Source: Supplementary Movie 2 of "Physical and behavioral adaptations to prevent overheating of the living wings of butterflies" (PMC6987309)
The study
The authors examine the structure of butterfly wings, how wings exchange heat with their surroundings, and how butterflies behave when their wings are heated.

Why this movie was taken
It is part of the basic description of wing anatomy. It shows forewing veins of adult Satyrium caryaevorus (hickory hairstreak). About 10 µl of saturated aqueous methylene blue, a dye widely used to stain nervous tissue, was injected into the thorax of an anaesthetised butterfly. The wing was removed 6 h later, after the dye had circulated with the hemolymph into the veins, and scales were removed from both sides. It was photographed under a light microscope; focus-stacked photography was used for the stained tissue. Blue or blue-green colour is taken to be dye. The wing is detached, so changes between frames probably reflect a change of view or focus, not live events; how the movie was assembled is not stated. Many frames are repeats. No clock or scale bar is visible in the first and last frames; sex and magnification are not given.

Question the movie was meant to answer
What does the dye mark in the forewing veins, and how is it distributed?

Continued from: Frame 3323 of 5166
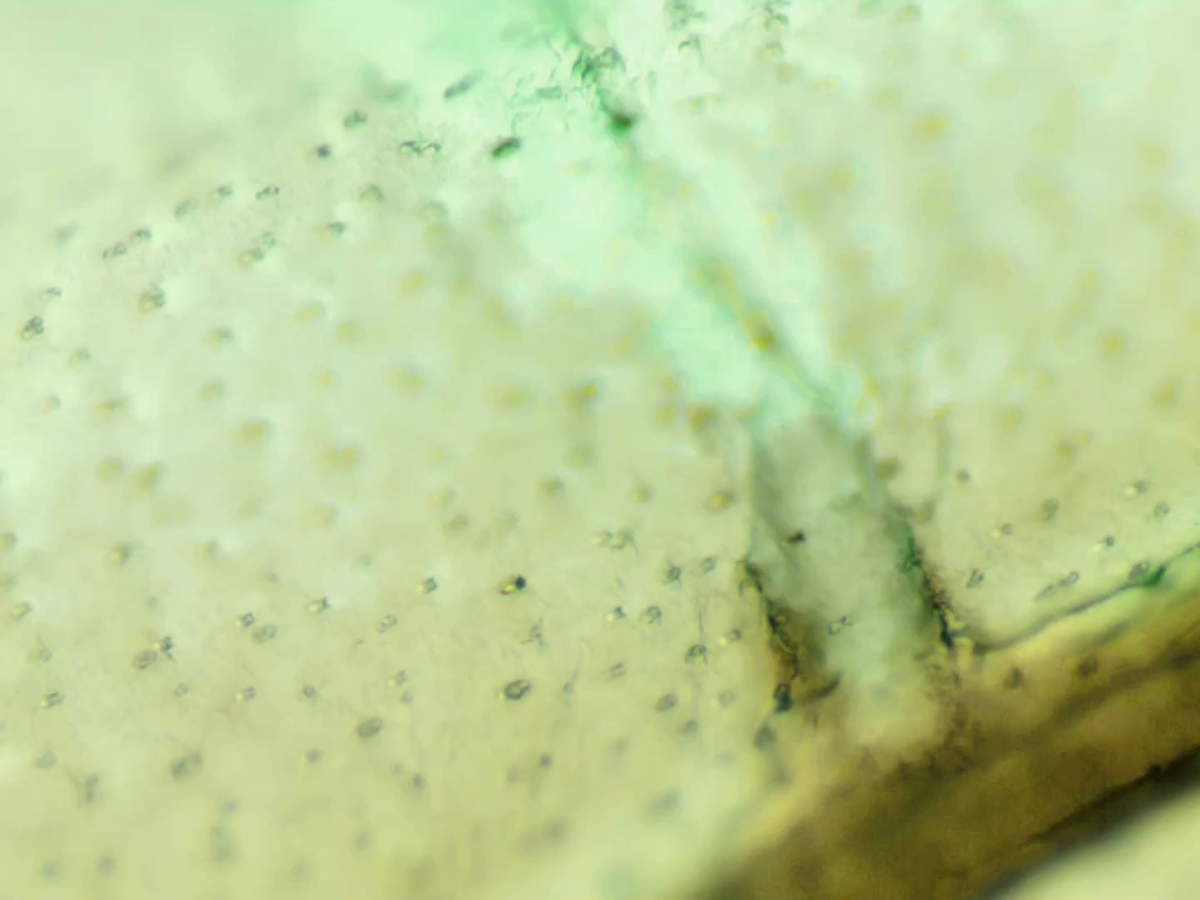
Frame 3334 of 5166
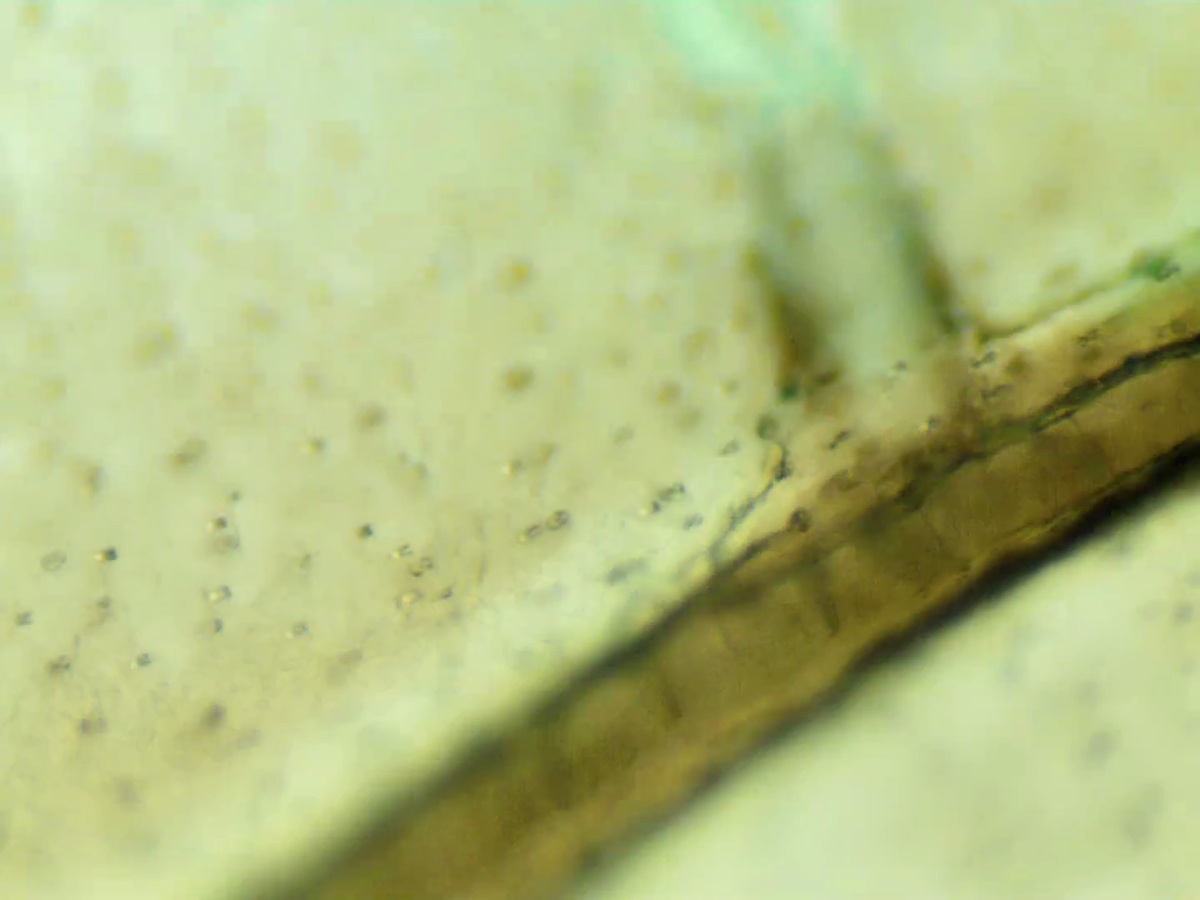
The thick amber vein probably carries its own dyed tissue past the cross-vein. As the view and focus shift onto this vein, a dark, blue-green strand appears inside its margin facing the stub, uneven in thickness, and becomes hard to separate from the dark wall beyond the junction. It could be the sensory nerve pressed against the wall, or stained epidermis lining the wall. No side branches or cell bodies are resolved to decide.

The strand passes the stub's mouth with only blurred stretches, so an open passage for hemolymph into the amber vein remains unproven; the strand could lie above or below an opening. The marginal strand I noted at frame 3323 lies outside this darker line, on the vein's shoulder, so epidermis or a cuticular fold now seems likelier there than a main nerve.

Cross-bars again span the lumen, probably cuticular ridges. The membrane beyond shows little dye. The tissue itself is unchanged.

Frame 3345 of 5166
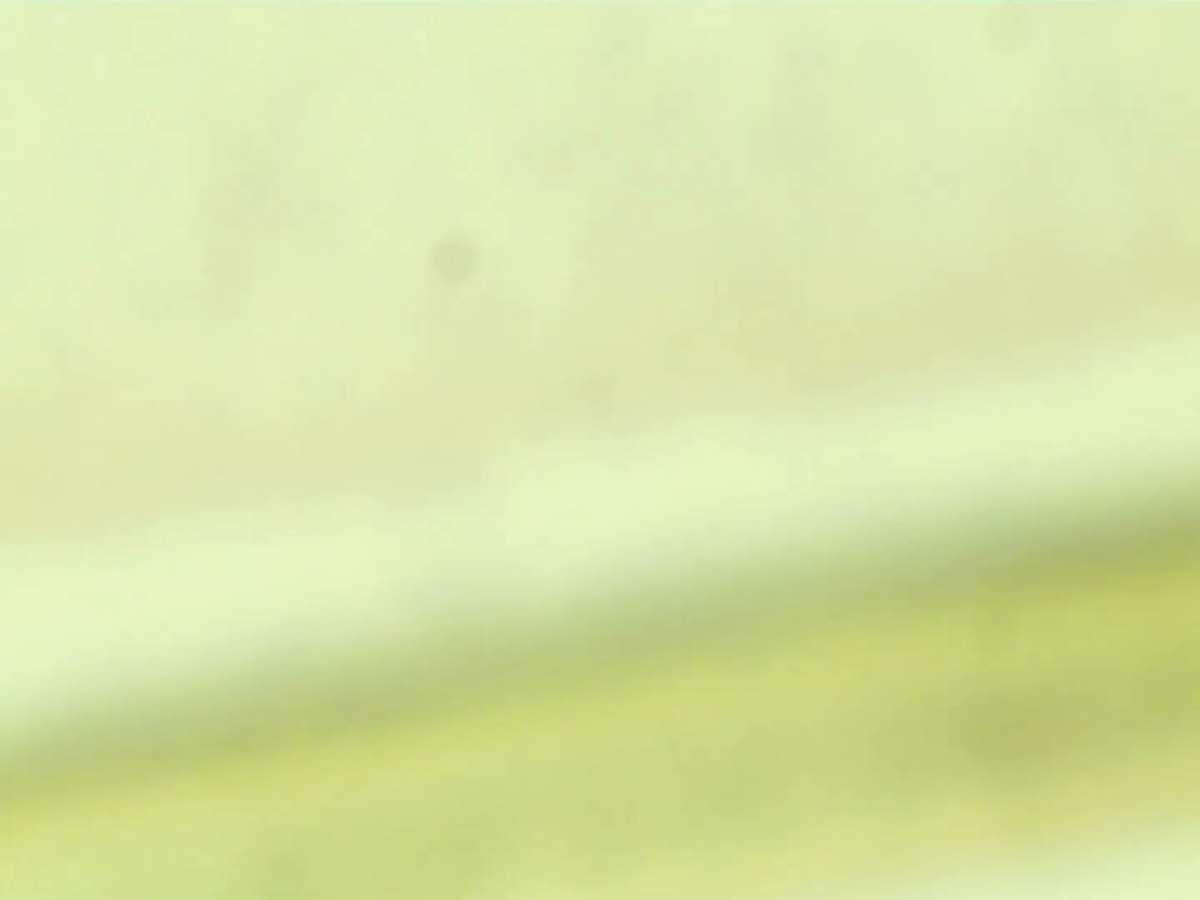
The thick amber vein probably stands well out of the plane of the membrane, as expected of a tubular spar in a corrugated wing. As the view slid along it, the ordinary scale sockets of the adjoining membrane came into focus while the vein blurred. A dark margin still followed the wall on the side where the cross-vein stub joined, which could be the dyed strand continuing as nerve or wall epidermis, although a blurred, thick cuticle edge can take on a similar tint.

Now everything is defocused and bright, and the vein in view looks broader and runs at a much shallower slant, so it is probably not the same stretch and may be a different, larger vein. It shows only a pale lumen and a softened wall, with no cord, branch or sensory cell resolved. The strand's disappearance therefore says nothing about where the nerve or dye ends, and the paler lumen cannot be read as thinner or less pigmented cuticle in the amber vein. The detached tissue itself did not visibly change, and the passage from cross-vein to amber vein remains unproven.

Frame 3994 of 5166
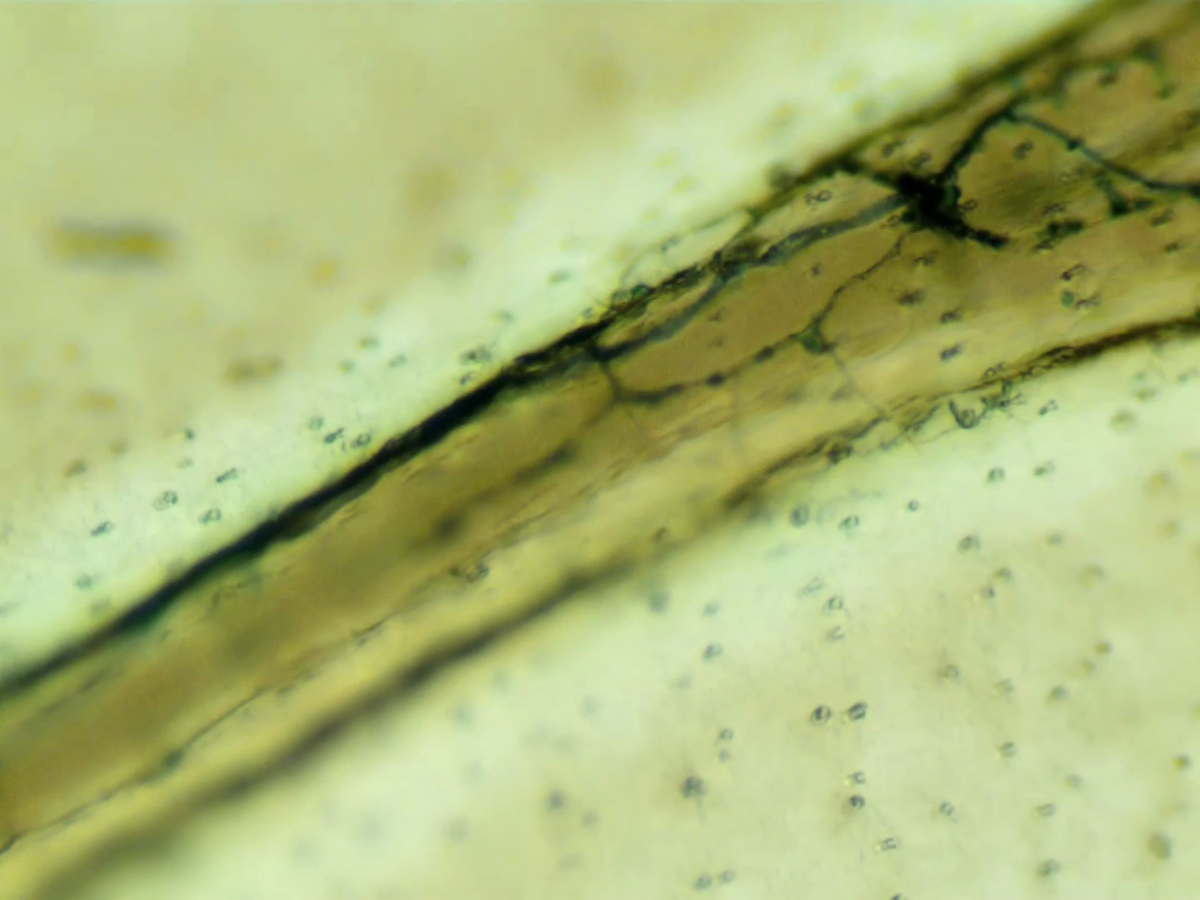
Dye is delivered from the wing base, and this route shows it. The view has jumped to a broad vein beside dark, scale-covered tissue, probably close to the base, where thick dyed cords branch and the lumen itself is strongly dyed. Farther out the lumen's tint fades until it matches the membrane beside it. The cord, probably the sensory nerve, thins against one wall and then reappears strongly, so fading alone does not mark a nerve's end.

Where the vein forks, the thick cord enters one daughter, while a paler strand in the other gives off a fine twig ending in a compact, strongly dyed body, as expected of an axon leading to a sensory cell. Near the fork, dyed star-shaped spots sit on cross-lines that reach the cord, so some cross-lines here probably carry living tissue, not just cuticular ridges.

The view follows the thick cord's daughter. There a dark strand along one wall continues into the lumen to a dense, branched node, and finer lines form partial loops across the vein. The node could be a nerve branch point, a cluster of cells or trapped dye. The loops fit nerve or trachea less well than strands of epidermis or cuticular folds. The flanking membrane stays largely undyed, and the tissue itself is unchanged.

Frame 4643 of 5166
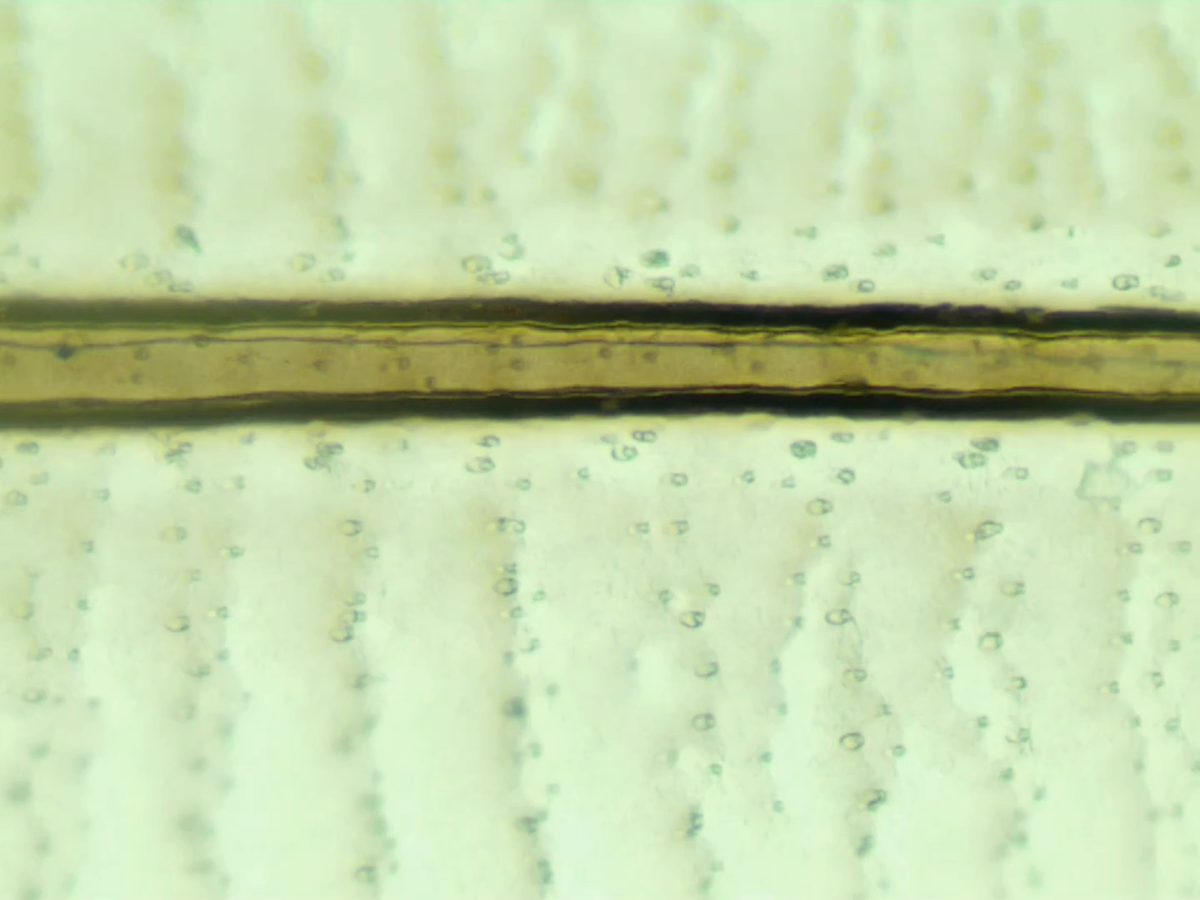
The nerve, as the dyed cord probably is, splits again where its vein does. The dense node at frame 3994 lies at a second fork, and dyed strands run from it into both daughters, which fits a nerve branch point, although clustered cells or trapped dye remain possible.

The first daughter followed is the thick amber vein of frame 3334: the same dark-walled cross-vein stub joins it just past the fork. A dark, branching strand passes the stub's mouth and continues outward as two fine lines, which favours nerve over wall epidermis for at least part of it. So the channel from the scent pad's corner meets a main vein here. The line then grows faint, with an isolated dyed spot beside it.

The view returned to the fork and took the other daughter. Its cord runs near one wall, and a fine twig crosses the lumen to a compact dyed body at the opposite wall, as an axon would to a sensory cell; another such body lies farther out. Toward the wing margin this vein narrows to roughly half, and its line becomes slender, passing one more compact body. Weak staining there leaves trachea possible.

The flanking membrane carries sockets of differing sizes in rows across the wing, probably cover and ground scales as in other Lepidoptera, with little diffuse dye. The tissue itself is unchanged.

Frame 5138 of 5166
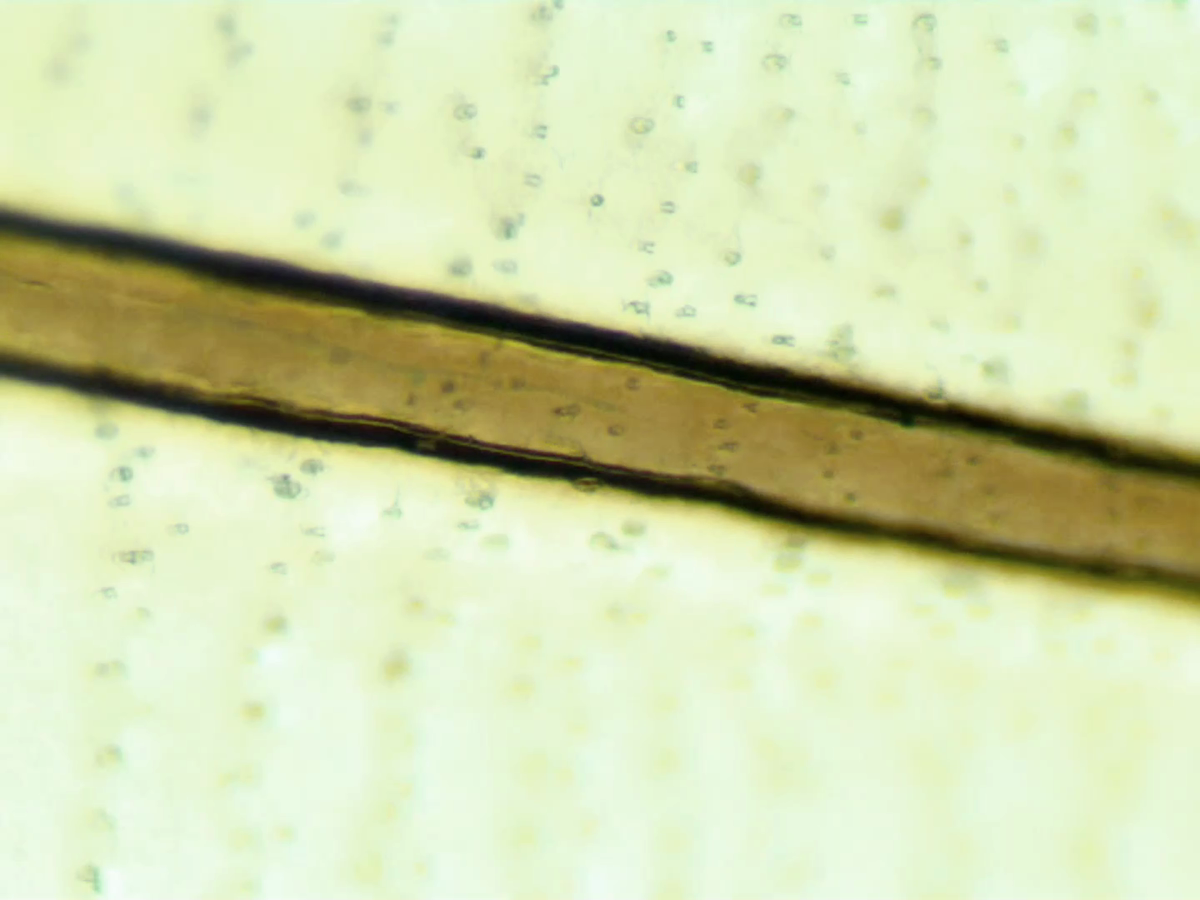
The daughter vein that did not receive the thick cord seems to carry little dyed nerve outward, although it stays broad. The view has returned to the fork described at frame 3994. Here this vein holds a paler strand, the twig ending in a compact dyed body, and, just beyond, a second strongly dyed, branched body against the wall facing the fork's angle. Such bodies fit sensory cells with their processes, though trapped dye could look similar.

Farther out, fine, winding lines with little dye approach the opposite wall, where another dark, dyed body sits. A thin line leaves this spot, winds back into mid-lumen and continues outward before fading, so a fine nerve may gather or supply cells along the way; trachea or fold remains possible. Now the lumen shows no clear cord. The surface sockets are sharp, so a deeper nerve could be missed, and pigmented cuticle could mask weak stain. Dye also marks membrane in the fork's angle but little farther out, consistent with local delivery or uptake.

Nerve supply thus need not follow vein width: this broad vein shows less dyed cord than the narrower daughters of the other branch. The tissue is unchanged.

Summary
The butterfly forewing's hollow veins carry hemolymph and, in insects generally, sensory nerves and tracheae. Here they retain methylene blue delivered over six hours of circulation. The wing is detached, so the movie travels over fixed anatomy, and frame numbers give viewing order only. At the start (frame 1), dye lies in patches within one broad vein and in a slender strand inside its neighbour. A continuous dyed cord, probably a sensory nerve, divides with the veins (frames 540–947), runs through the scent pad's veins, and sends twigs to compact bodies that could be sensory cells (1409–1695). The male scent pad's crowded sockets and membrane take up dye strongly (969–2399), around a vein that forks inside it. At the pad's corner a pale, dyed junction leads through a soft channel to a thick vein (3048–3334). A second cord, followed from near the wing base, branches at two forks (3994, 4643); one daughter is that same thick vein. In the outer veins the cord becomes faint or undetectable (4643–5138), which could reflect fewer axons, weaker staining or focus.

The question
The movie answers this partly. Dye most consistently marks a branching cord inside the veins. Its forking and its twigs to compact bodies favour sensory nerve (frames 540, 947, 1409, 1673, 1695, 3994, 4643), and the authors describe the stain as sensory neurons, but trachea is not excluded, because no neuronal marker or clear cell structure is shown. Dye also marks wall tissue or hemolymph residue (2102), scent-pad tissue (969–2399) and the vein junction and channel (3048, 3323), so it is not specific to neurons. Its distribution is patchy: strong near the base, the first fork and the pad, fading outward in the lumen (3994), and weak in most membrane and some outer veins (5138). Defocus and overexposure limit comparisons (936, 1409, 1673, 3345), and absent stain does not prove absent nerve.

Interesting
First, scent-pad sockets with dyed rims sit beside pale ones (frame 2399), and staining drops sharply along part of the pad's margin (1695). Scent pads of this tribe are described as pockets with secretory cells (PMC8113907), and films of living males from this study show hemolymph passing through the pad. Living cells may take up the dye; stained cuticle could look similar. I am fairly sure uptake is local, less sure of its cause. Nuclear staining and electron microscopy, with undyed wings as controls, would test this.

Second, the dyed junction at the pad's corner (3048) lies where hemolymph leaves the pad in living males of this species, and resembles the site of a beating wing heart in a related hairstreak. It continues as a soft channel to a stub on a thick vein (3323, 4643). It may be the pad's drain and pump. Confidence is moderate for the drain, low for a pump here; filming the junction in a live wing and serial sections for muscle and an open lumen would show it.

Third, a broad vein shows little dyed cord outward (5138), although a twig near its fork ends in a dyed body and another body lies farther out. Sensory supply may not scale with vein width. Confidence is low; neuronal immunolabelling and axon counts in cross-sections would test it.

